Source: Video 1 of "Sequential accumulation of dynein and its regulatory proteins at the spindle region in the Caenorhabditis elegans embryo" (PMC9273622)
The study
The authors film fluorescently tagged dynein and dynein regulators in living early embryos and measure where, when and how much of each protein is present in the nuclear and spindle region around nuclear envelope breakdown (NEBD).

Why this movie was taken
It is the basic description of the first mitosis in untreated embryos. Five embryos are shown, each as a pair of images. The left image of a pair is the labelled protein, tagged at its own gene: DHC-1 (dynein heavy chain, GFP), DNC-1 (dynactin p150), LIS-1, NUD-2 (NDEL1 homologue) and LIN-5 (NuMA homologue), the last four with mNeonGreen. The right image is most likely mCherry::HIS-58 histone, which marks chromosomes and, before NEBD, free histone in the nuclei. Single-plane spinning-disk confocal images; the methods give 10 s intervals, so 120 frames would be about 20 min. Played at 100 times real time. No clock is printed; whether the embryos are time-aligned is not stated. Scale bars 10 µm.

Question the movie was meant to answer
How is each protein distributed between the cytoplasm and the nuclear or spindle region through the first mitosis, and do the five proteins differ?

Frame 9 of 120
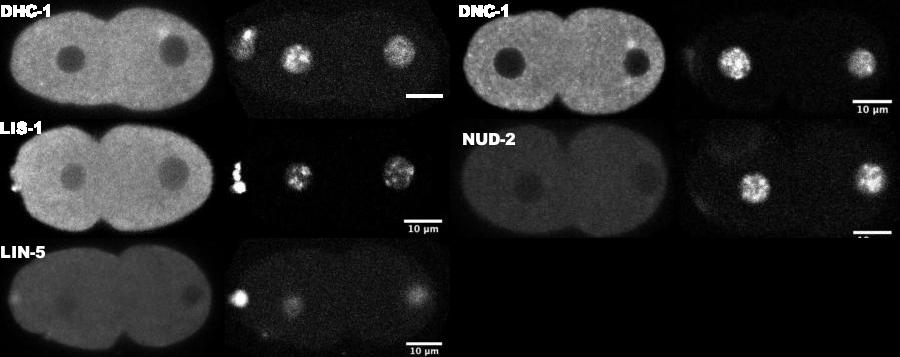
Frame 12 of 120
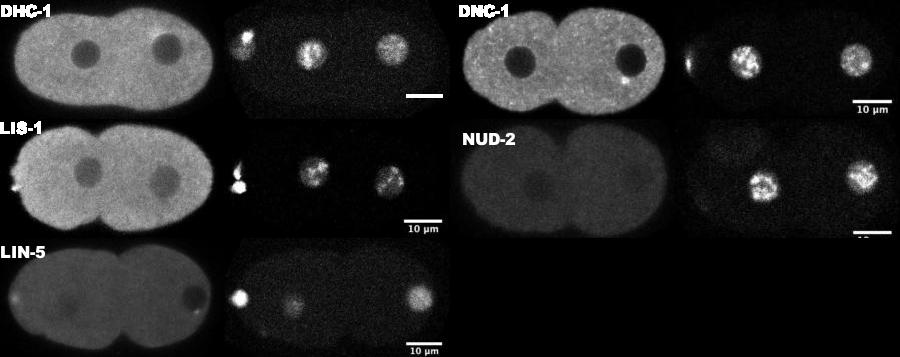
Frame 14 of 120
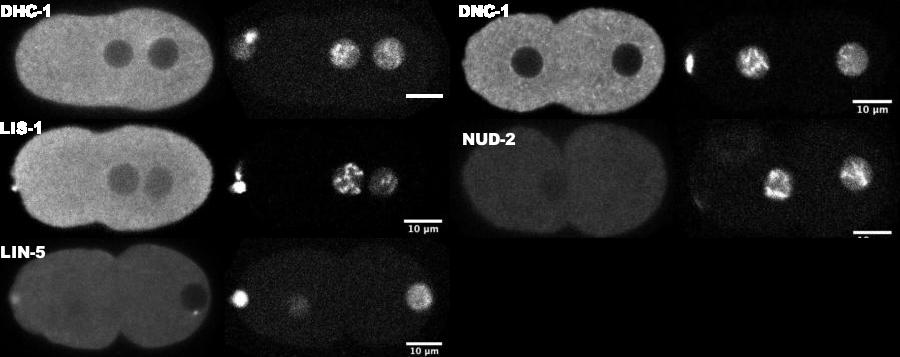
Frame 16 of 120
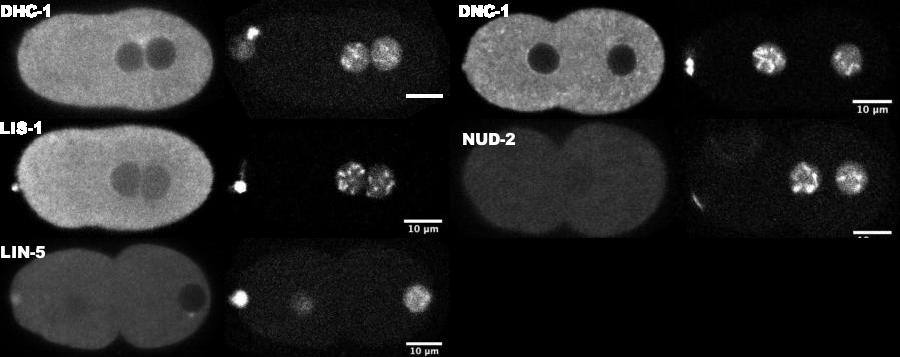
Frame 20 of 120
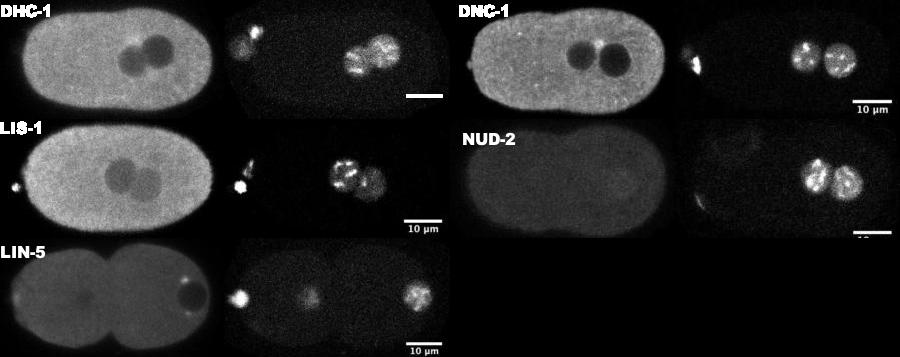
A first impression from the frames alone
NUD-2 enters intact-looking pronuclei sperm side first, although the maternal chromatin is more condensed. Seen: the sperm pronucleus loses its dark NUD-2 contrast first, while the pronuclei are still far apart, and passes the cytoplasmic level before contact. The maternal pronucleus follows. Histone outlines stay round and free histone stays inside, so gross leakage is unlikely. The close-ups at frames 14 to 24 show coarser, brighter clumps in the maternal pronucleus, so NUD-2 entry does not follow condensation. Inference: entry may report a local mitotic signal near the sperm centrosomes (for example a kinase acting on pores, import or export), which would make NUD-2 an early sensor of the sequence that ends in sperm-first NEBD.

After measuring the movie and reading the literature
NUD-2 fills the sperm nucleus half-minute first
In the one untreated worm embryo filmed, the dynein helper NUD-2 builds up in the sperm-derived nucleus about 30 seconds before the egg-derived one, which is about the same lead with which the sperm nucleus later opens, and the paper's averaged curves suggest that such a lead is usually smaller.

What is missing comes first: there is one untreated NUD-2 embryo, no replicate, and no test of centrosomes, kinases or pores. The cause of the order is therefore untested. The paper's averaged curves and its nocodazole result speak against a general, centrosome-started lead.

The observation itself holds in 1 of 1 embryo. NUD-2, the worm NDEL1, is equally low in both pronuclei at frame 7. The sperm side reaches the cytoplasmic level at frame 16.6 and the maternal side at 20.1, about 30 s apart over a range of thresholds and disc sizes. At frames 17 to 19 the sperm nucleus is brighter and the maternal one darker than cytoplasm, which blur cannot produce. The maternal chromatin is coarser from about frame 16, after sperm entry has begun, so the more condensed nucleus fills second in this embryo.

A new measurement makes the finding more ordinary. Free histone falls 31 to 38 s earlier in the sperm pronucleus than in the maternal one. The NUD-2 lead thus equals the NEBD lead: relative to its own breakdown, each nucleus takes up NUD-2 at about the same time. The sperm nucleus simply runs ahead.

Nocodazole separates the two events. In the one movie embryo NEBD is about 100 s apart, but NUD-2 reaches the cytoplasmic level only 12 to 18 s apart. The authors plot two such embryos and conclude that onset is simultaneous (Fig. S6). That argues against entry being started by the signal that times sperm-first NEBD, though nocodazole does not remove centrosomes. Later the sperm side leads by 43 to 49 s at levels of 1.2 to 1.25, mostly before its histone falls. The same late direction appears in one embryo with an injected NUD-2 fragment, but the authors' second nocodazole embryo shows no clear lead before NEBD.

In untreated embryos the paper's separate sperm and oocyte means (four embryos, Figs 4d and S5b) nearly coincide; I read at most about 10 s by eye. The 30 s here may be above average.

The best account is a largely shared prophase timer with a modest, variable sperm advantage. Figs 1, 3, 4, 6, S5 and S6 were viewed; none describes the untreated offset. NUD-2 enrichment before NEBD was already known, as was centrosome-proximal pore disassembly. What is left as new is small: the offset in one embryo, its match to the NEBD offset, and its independence from visible condensation. A paired re-analysis of the authors' eight untreated embryos would settle it.

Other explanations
1. A local centrosome signal starts entry (first reader), about 12%. For: sperm first in the untreated embryo; its NUD-2 lag equals its NEBD lag. Against: onset nearly simultaneous in nocodazole although NEBD is about 100 s apart. Not decisive: centrosomes are not seen and nocodazole does not remove them. 2. Individual differences between nuclei (size, age, import capacity), about 13%. For: only one untreated embryo; paper means nearly overlap. Against: same late direction in 3 of 3 embryos. 3. Gentle sperm envelope leak before histone loss, about 7%. For: lead grows towards sperm NEBD. Against: NUD-2 exceeds cytoplasm about 2 min before histone falls; dextrans do not visibly enter early. Free histone is imported and binds chromatin, so it is an imperfect leak test. 4. Focus artefact, about 3%. Against: opposite-sign contrast at frames 17 to 19. 5. Condensation drives entry: not supported in this embryo, where the more condensed nucleus fills second; not tested causally.

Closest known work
Nearest: PMC9273622 (source, opened). Same early accumulation, sperm and oocyte curves, simultaneous onset in nocodazole. Left as new: a roughly 30 s sperm lead in one untreated embryo, equal to its NEBD lead, with the maternal chromatin more condensed; and a late sperm lead in one nocodazole embryo. PMC5818066 (passages opened): NUD-2::mCherry enriched in pronuclei just before NEBD, no order given in those passages. PMC10355831 (passages opened): pore disassembly starts near centrosomes; PLK-1 dependent and independent steps. It cites Portier et al. (PMC2973840, could not be opened) and Hachet et al. 2012 (not opened). PMC7544505, PMC10488725: abstracts only. Searches 29 to 32, 36, 37 found no report of sperm-first NUD-2 entry.

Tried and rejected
Focus or drift, disc size, repeated frames, general nuclear filling and histone saturation (at most 8% of maternal pixels) do not explain the lag. The MAIN half of a check gave contradictory lags (NUD-2 lag -0.6 at level 1.0; histone lag down to -4.9) because its looser histone threshold lost the maternal nucleus (values below background at frames 31 to 40); it was discarded and repeated in a check with the original segmentation, which tracked both nuclei. In a check the histone p35 curve at 30% gave no lag, because condensed chromatin enters the disc late; the other seven of eight histone thresholds gave 3.1 to 3.8. Video 2 before frame 26, Video 5 frames 55 to 85 (focus) and 109 to 111 (swapped labels) not used.

